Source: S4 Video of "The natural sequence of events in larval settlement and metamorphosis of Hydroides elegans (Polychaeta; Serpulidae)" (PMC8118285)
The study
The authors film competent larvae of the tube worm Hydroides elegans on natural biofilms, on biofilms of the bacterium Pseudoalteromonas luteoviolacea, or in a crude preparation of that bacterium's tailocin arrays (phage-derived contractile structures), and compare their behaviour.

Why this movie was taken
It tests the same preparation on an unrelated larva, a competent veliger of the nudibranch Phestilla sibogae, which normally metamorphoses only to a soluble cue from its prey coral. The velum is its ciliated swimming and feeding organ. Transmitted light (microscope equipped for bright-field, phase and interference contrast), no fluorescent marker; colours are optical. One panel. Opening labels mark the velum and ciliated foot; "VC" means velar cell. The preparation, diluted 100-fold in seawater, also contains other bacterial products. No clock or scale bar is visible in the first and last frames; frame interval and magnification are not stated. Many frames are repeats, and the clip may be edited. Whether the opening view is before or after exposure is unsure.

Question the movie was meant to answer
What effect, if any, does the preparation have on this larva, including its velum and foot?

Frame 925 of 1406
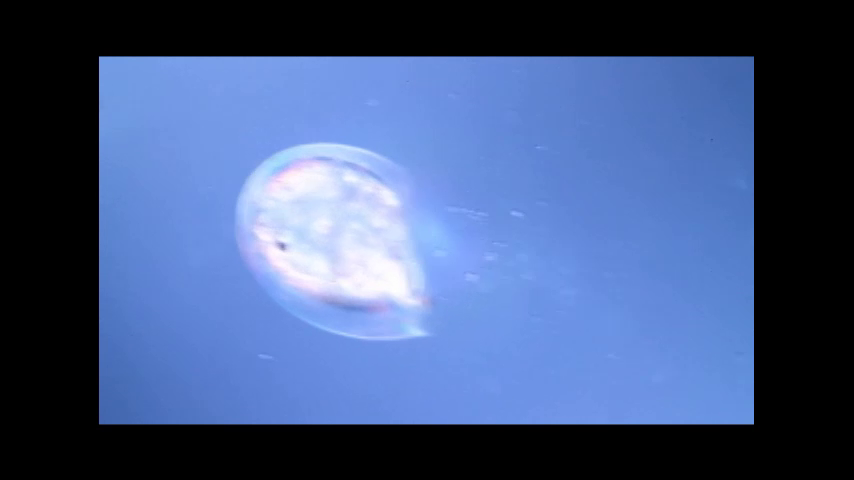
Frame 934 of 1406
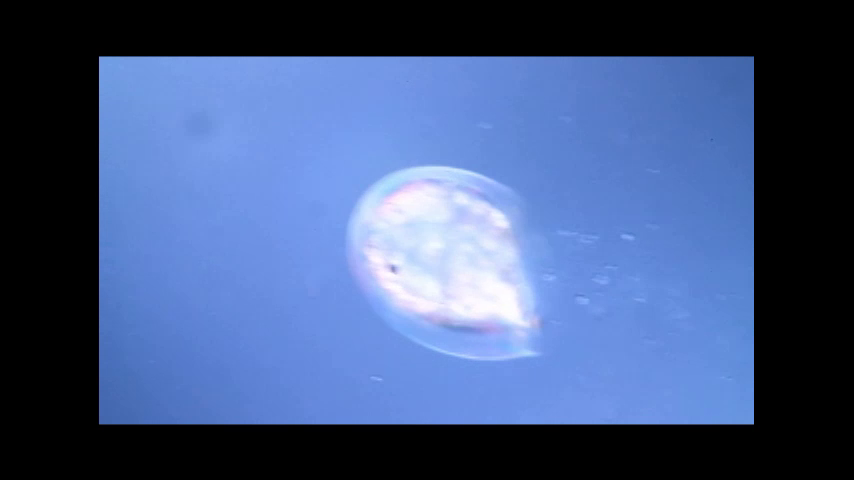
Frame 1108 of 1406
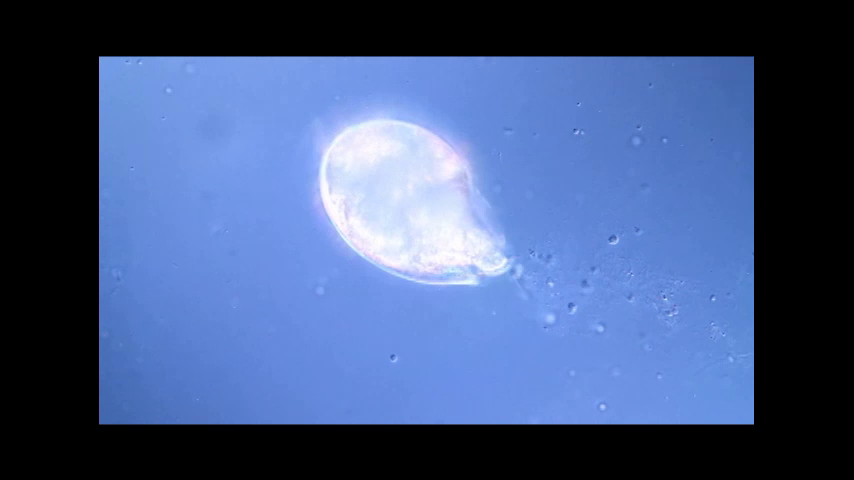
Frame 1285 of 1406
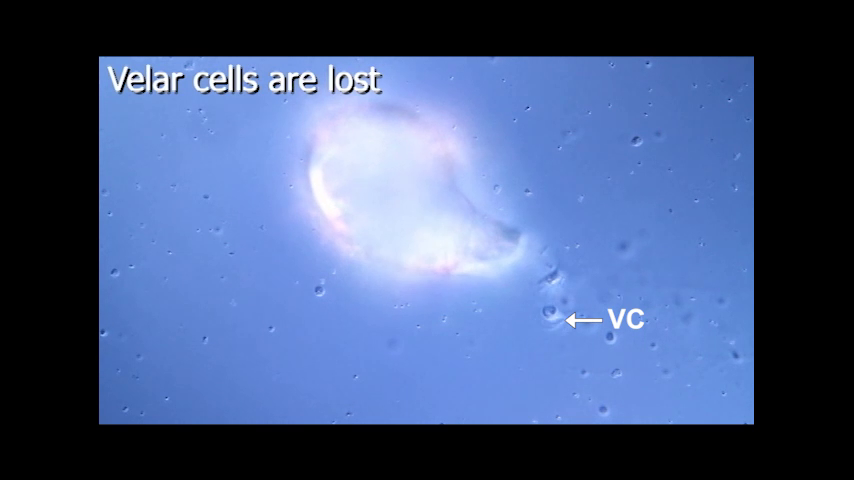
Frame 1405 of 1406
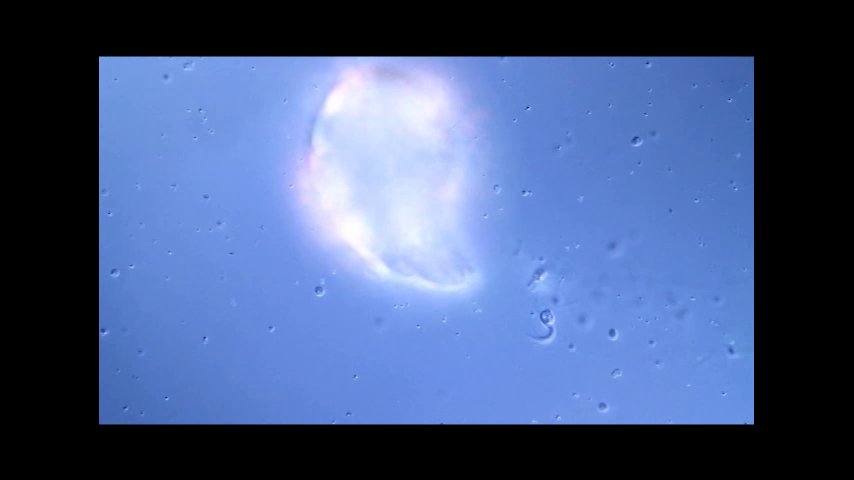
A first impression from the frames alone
The shed velar cell keeps moving its long cilia, then holds a hook with only the tips flickering. Seen: the cell's long cilia form a loop, an arc, splayed strands and finally a hook, while small bodies around it stay fixed and sharp. Wide sweeps give way to a held hook over about the last 30 frames. Known: ciliary beating needs ATP, and raised calcium can arrest or reorient molluscan velar cilia. Inference: the cell was released while still energised, so its attachments probably failed before its membrane did. That argues against outright lysis by tailocins. The hook could be a pause, calcium arrest from a leaky membrane, or the start of running down. The authors' label reports only that velar cells are lost. Tumbling accounts for part of the shape change.

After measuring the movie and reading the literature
A shed velar cell keeps beating, then stops
One swimming-organ cell shed by a sea-slug larva in a bacterial preparation keeps bending and sweeping its long cilia in the water, then suddenly holds them in a hook with a slight quiver, so its cilia were still working after it came off.

A competent Phestilla larva in the tailocin preparation sheds cells from its velum, the ciliated swimming organ. The authors label one of them VC and report only the loss. Was that cell inert when it left?

The decisive tests for cause are missing: no dye, calcium signal, control velar cell or view of release. What follows concerns one cell of two in view, in one larva.

It was not inert. From its first sharp view (about frame 1141) the cell lies outside the larva with a long tuft of cilia. Over 1153-1231 the body is nearly still while the tuft becomes an arc, an S, a straight brush and splayed strands. Its inner and middle parts turn in opposite senses (r = -0.57 and -0.35 in two windows), whereas in the final hold they turn together (+0.61), as a stiff tuft should. The frames are few and the middle and outer parts agree throughout, so this is good but not overwhelming evidence of bending. From 1243 to 1375 the cilia sweep round and the body wobbles; tumbling and beating cannot be told apart.

Between 1375 and 1381 it stops, and for nine decoded frames holds a hook. The whole bundle still rocks, most at the tips. The stop is not an edit: the larva keeps moving and debris is continuous.

The first reader said small bodies stay fixed. In fact 11 of 14 tracked bodies move less in the hold than just before, and three do not. I tested whether this shows the cell stirring water. It does not: the effect follows distance from the larva as well as distance from the cell. The second shed cell moves too, but shows no clear bending of its own.

So one detached cell very probably had working cilia. That its attachments gave way before gross lysis is a fair inference for this cell only. Small pores remain possible: the same structures make pores in Hydroides cilia, and permeabilise human cells and raise their calcium. The hook could be calcium arrest, run-down, a pause or catching on the glass.

No repeat was found in the three other movies, and none shows velar cells shed without the preparation, so nothing here is specific to tailocins. Figs 5 and 6 are stills. Ciliated cells removed from airway tissue are already studied while beating, so persistence is ordinary. The modest value is a qualification of the authors' phrase 'destructive to larval ciliated cells': at least one cell outlived its release. A dye and calcium indicator on freshly shed cells, beside mechanically freed ones, would decide.

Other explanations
Rigid cilia on a tumbling cell: inner and outer parts of the bundle turn in opposite senses in 1153-1231 while the body is nearly still, so rejected there as the whole account; cannot be excluded for 1243-1375. About 0.05 as sole cause.
Passive waving in flow from the larva: not excluded by the particle test, which fits the larva as well as the cell. Disfavoured because the cilia move far more than neighbouring bodies and the larva is still moving in the hold. About 0.05.
Focus or encoding: focus changes near 1195-1201 and 1375-1378, but cannot make the series of bends; background change stays low. About 0.01.
Splice or freeze at the end: rejected.
Mucus tether: not excluded; the body stays near one spot. It would not make the cilia passive.

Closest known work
Nearest opened: PMC11796346 (passages). Same: P. luteoviolacea contractile structures acting on larval cilia, making pores, with membrane leak and calcium rise in human cells. Different: no Phestilla and no shed cell followed in the passages read. It makes a partly leaky, calcium-arrested cell plausible.
PMC8118285 (opened): source of the movie; shedding reported, ciliary activity afterwards not.
PMC3487807 (opened in passages): a bacterial supernatant slows airway cilia and later detaches ciliated cells; beating of the detached cells not described in those passages.
PMC10482390 (opened in passages): multiciliated cells extruded from Xenopus skin; beating afterwards not described there.
PMC4518617 (not opened; abstract in search): cilia beat measured on ciliated cells brushed from the human nose.
Left as new: one example of continued beating, then arrest, in a velar cell shed in this preparation. Older nudibranch papers could not be reached and may describe beating cast-off cells.

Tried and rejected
Particle quietening as proof that the cell stirs the water: rejected, since distance from cell and from larva fit equally.
Second shed cell as a repeat: rejected; no independent bending seen.
S3 food-groove cells as a repeat: rejected; still touching the larva.
Angle tracking over 1249-1291: failed because the VC arrow captured the detector; not used. One 'fixed particle' box returned nothing.
The VC-box difference mixes beating, wobble and focus; supporting only.
Beat frequency: not attempted, frame interval unknown.

